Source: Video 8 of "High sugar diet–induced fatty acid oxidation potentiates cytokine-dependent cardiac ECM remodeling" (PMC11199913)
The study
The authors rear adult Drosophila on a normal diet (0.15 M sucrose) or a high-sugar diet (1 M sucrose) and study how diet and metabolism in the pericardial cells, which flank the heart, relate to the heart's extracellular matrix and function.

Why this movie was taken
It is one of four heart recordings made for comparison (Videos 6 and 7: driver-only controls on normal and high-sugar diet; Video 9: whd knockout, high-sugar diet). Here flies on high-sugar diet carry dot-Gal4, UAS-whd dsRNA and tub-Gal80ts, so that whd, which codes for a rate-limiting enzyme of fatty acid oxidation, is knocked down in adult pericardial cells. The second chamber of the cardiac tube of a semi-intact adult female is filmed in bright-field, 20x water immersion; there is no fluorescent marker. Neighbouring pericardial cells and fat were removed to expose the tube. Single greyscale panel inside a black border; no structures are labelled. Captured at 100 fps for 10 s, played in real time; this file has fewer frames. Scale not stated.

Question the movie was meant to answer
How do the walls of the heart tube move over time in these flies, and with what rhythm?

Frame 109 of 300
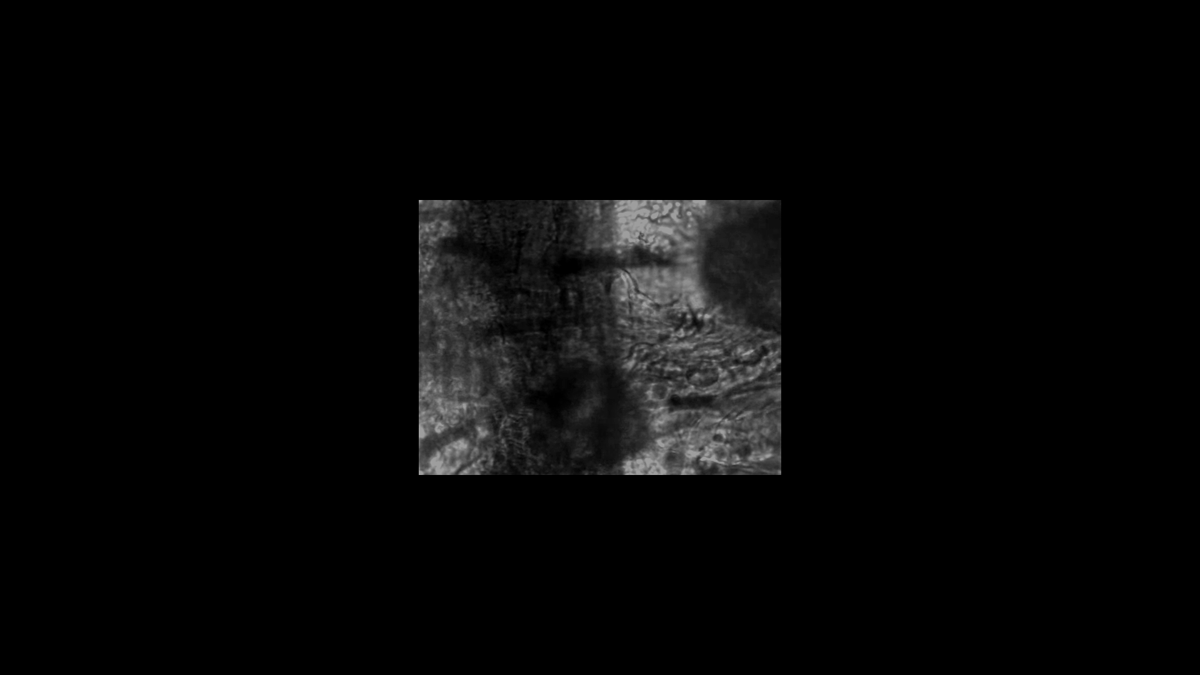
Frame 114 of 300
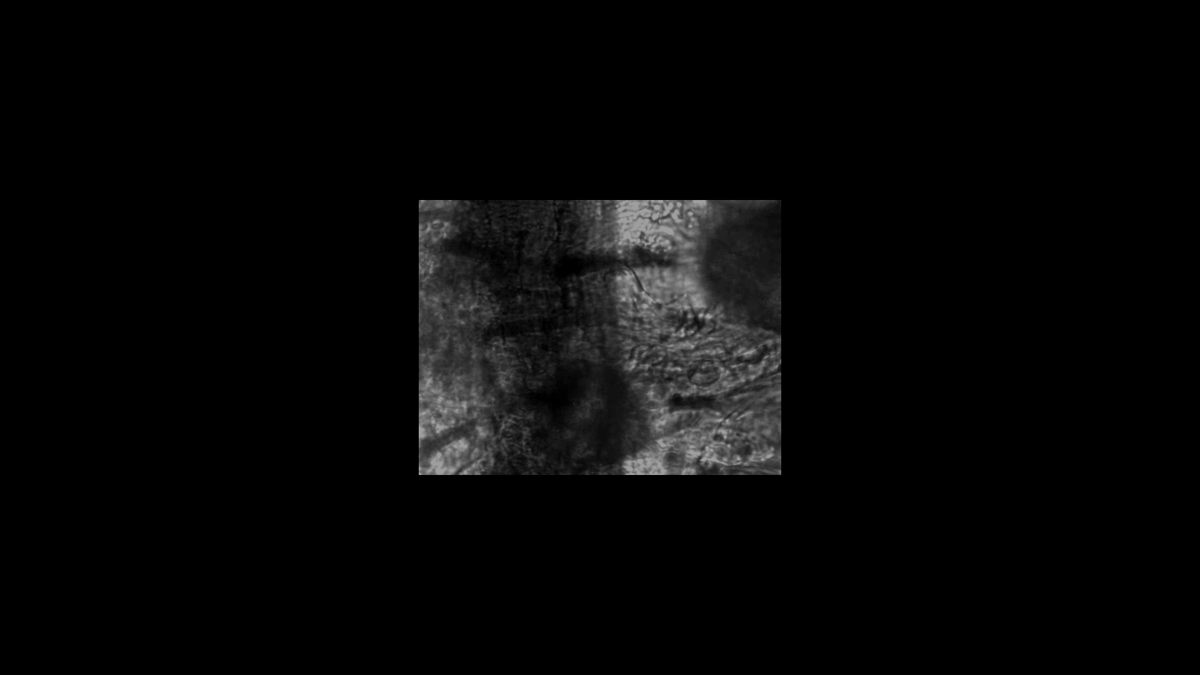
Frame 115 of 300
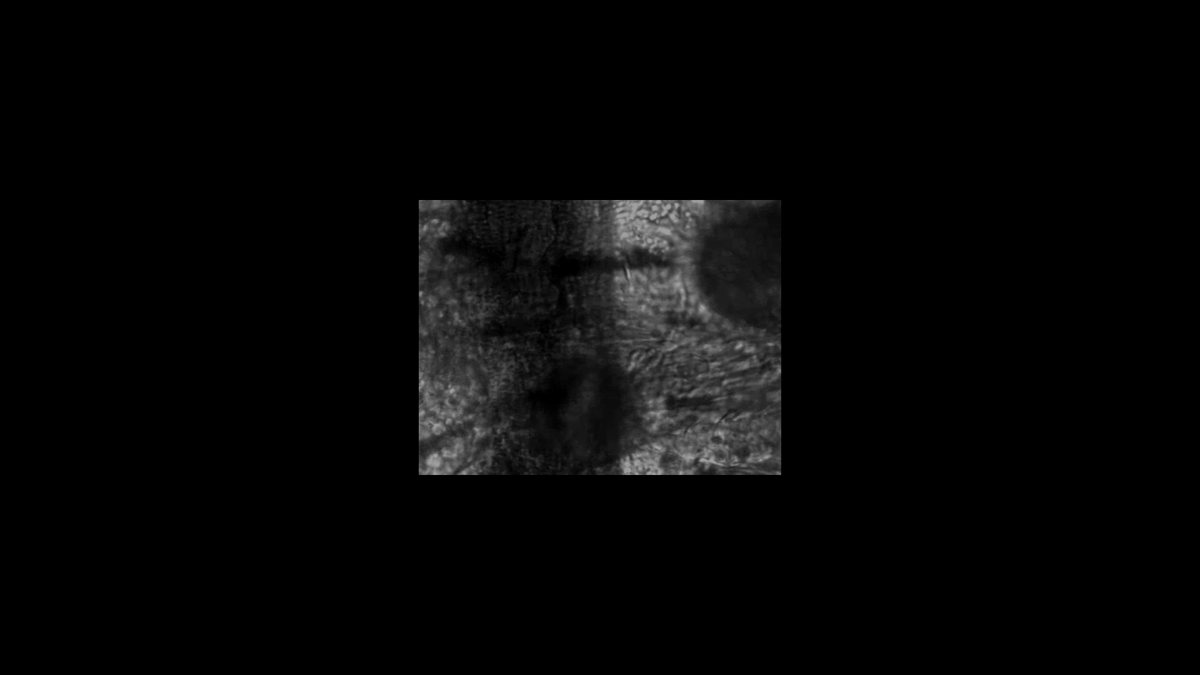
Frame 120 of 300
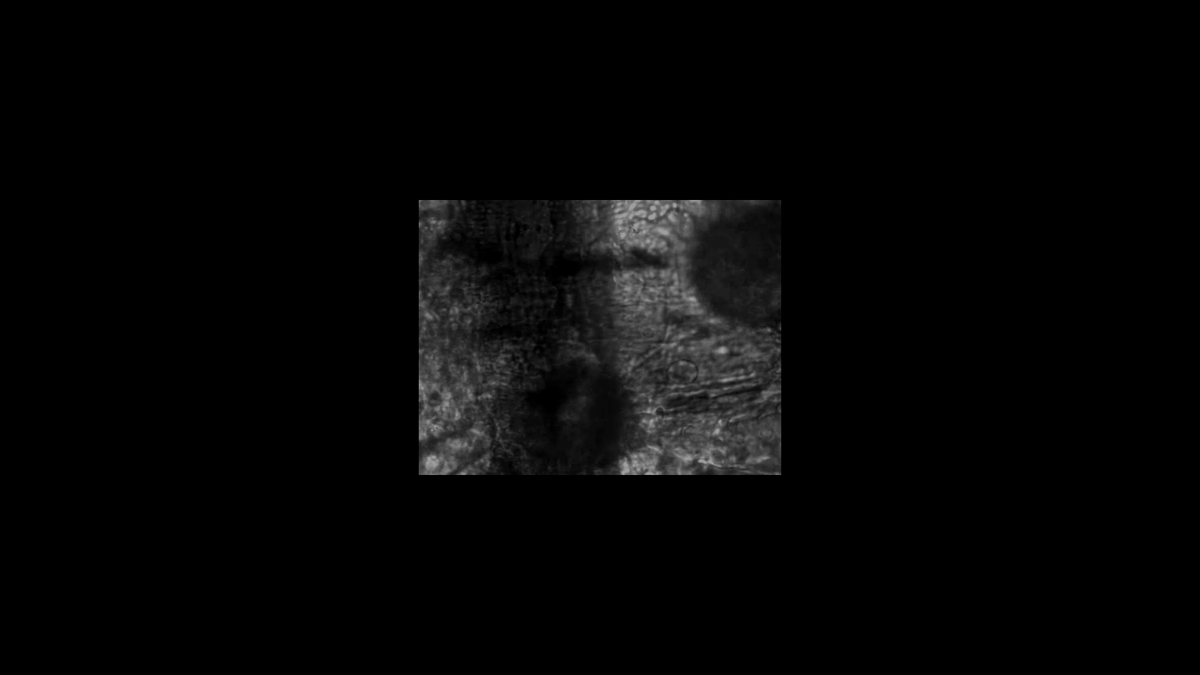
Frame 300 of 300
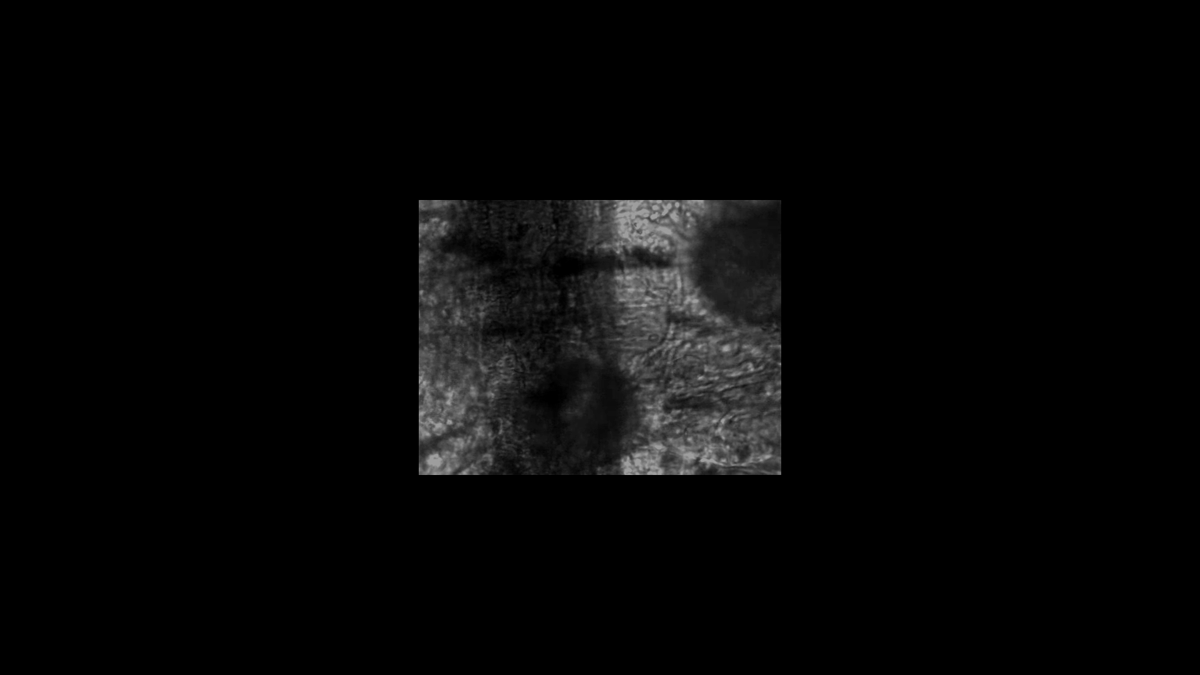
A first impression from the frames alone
The interrupted contraction occurs where the alternation predicts a short beat, so it may be a short beat plus an early second activation. Seen: from 107 to 227 long and short beats alternate, so 249 should be short. The notes report that the fold largely opens at 254, about the release time of a short beat, then re-forms by 256; the kymograph band is split there. The following interval (24 frames) is the longest. Inference: a short systole was followed by a second activation before rest. This may be an unfused version of the process that makes other systoles long. A body-wall twitch or uneven release could look similar.

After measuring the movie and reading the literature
A split heartbeat, perhaps two joined activations
In one fly on a high-sugar diet, part of the heart field starts to loosen during one long beat (1 of 15) and then tightens again; this could be a short beat plus an early second activation, but most tissue outside that region did not let go, so a twitch of neighbouring tissue is still possible.

A fly heart beat normally squeezes once and lets go. One beat of 15 in this movie, starting at frame 249, hesitates: the fold beside the dark bar is sharp by 252, blurs and partly opens at 253-255, and is sharp again at 256-257. The frames are distinct. Matched to other beats, the fold at 254 looks most like a short beat starting to release, and at 256 like a long beat still held.

The evidence against comes from the same pixels. Voltage or calcium, the deciding test, was not recorded. A whole-field and six-strip test that finds 6 two-humped beats of 14 in Video 7 finds none of 14 here. The disc edge does not measurably rebound and the column does not dip; only the distance between them does, losing about 35% and regaining about 15% of its excursion. Most of that dip is the column moving further right than in any other beat. Movement of neighbouring tissue during one long contraction is therefore a serious rival.

The interpretation rests on the pattern around the event. Systoles fall into two classes, 4.0-4.5 and 6.6-8.2 file frames; the rest after 249 is ordinary, so its long interval comes from its systole. Two beats, 147 and 291, have a clearly two-peaked column, and in 187 the column beat is short while the disc beat is long. Yet four other long beats show no second peak, and the 'expected short' argument rests on seven alternating beats.

In other movies, two-humped systoles number 6 of 14 (Video 7), 1 of 14 (Video 2), 1 of 18 (Video 4) and 1 of 16 (Video 9); Videos 4 and 2 also have 3 and 2 couplets. Normal-diet Video 6 has 0 of 19, but has three unexplained small bumps between beats. With one fly per condition, no effect of diet or of whd can be claimed. Eight of nine long systoles in Video 2 show no dip, so long does not prove double.

The paper plots arrhythmia index, intervals and M-modes, with no split beat marked in the figures seen. This record's index, about 0.107, is near its group value.

The nearest paper opened shows two-peaked and bursting action potentials matching wall movements in potassium-channel mutants. What remains new is modest: countable two-humped beats and couplets in high-sugar recordings. I cannot tell whether beat 249 is one of them; I put a second activation at about 45%.

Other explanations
Body-wall or neighbouring-tissue movement during one ordinary long systole (about 30%). For: the column and most tracked tissue move furthest right at 253-255, frame 254 is poorly matched by any other, and disc and whole field do not re-contract. Against: other long beats show a late push without an opened fold, and the fold resembles a releasing beat. No fixed body-wall landmark was identified, so the first reader's refuting test is not settled.

Staggered release, or a wobble within one prolonged activation (about 20%). For: in 187 disc and column durations disagree, and the dip is partial. Against: the fold re-forms.

Focus change, compression or decimation from 100 fps to 300 frames (about 5%). For: the fold leaves focus. Against: several successive distinct frames, and edge positions change as well as texture.

Specific to whd knockdown: not supported, since the control V7 shows stronger two-humped beats; one fly per condition cannot compare conditions.

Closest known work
PMC5459509 (opened), nearest. Same: Drosophila hearts can fire two-peaked or bursting action potentials, likely from early afterdepolarizations, and peaks match wall movements 1:1; old wild-type hearts show triggered action potentials. Differs: potassium-channel mutants and age, with voltage recorded. Left as new: only that two-humped systoles and couplets can be counted in these high-sugar recordings, without electrical proof.
PMC4087024 (opened): ectopic beats during or just after relaxation rise with age; calcium imaging, not diet.
PMC3542070 (opened): 1 M sucrose causes irregular beating and fibrillation; split beats not described in the passages read.
PMC12965717 (opened): high-fat-diet arrhythmia via cardiac neurons; beat shape not described in the passages read.

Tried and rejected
Whole-frame correlation and six-strip double-hump test: negative for 249 and for every main-movie beat. Disc edge alone: rebound within noise. Disc-on-column regression: 249 only just outside other beats' range. Mean brightness: also dips in beat 107 at peak contraction, so not evidence of opening. Regional dissimilarity from rest peaks at 253-255, so the fold is not returning to rest. Block-average curves: single hump at 249, dips on the left in 147 and 291. Disc template tracking jumped, replaced by a threshold edge. Alternation as predictor: too few beats. V6 as a clean negative: weakened, because 3 small bumps between beats (frames 86, 233, 250, about 0.42-0.44 of a beat) lie below the 0.5 threshold and are unexplained (a check frames show the field changed, cause not clear). Direction of a second wave: not resolved.

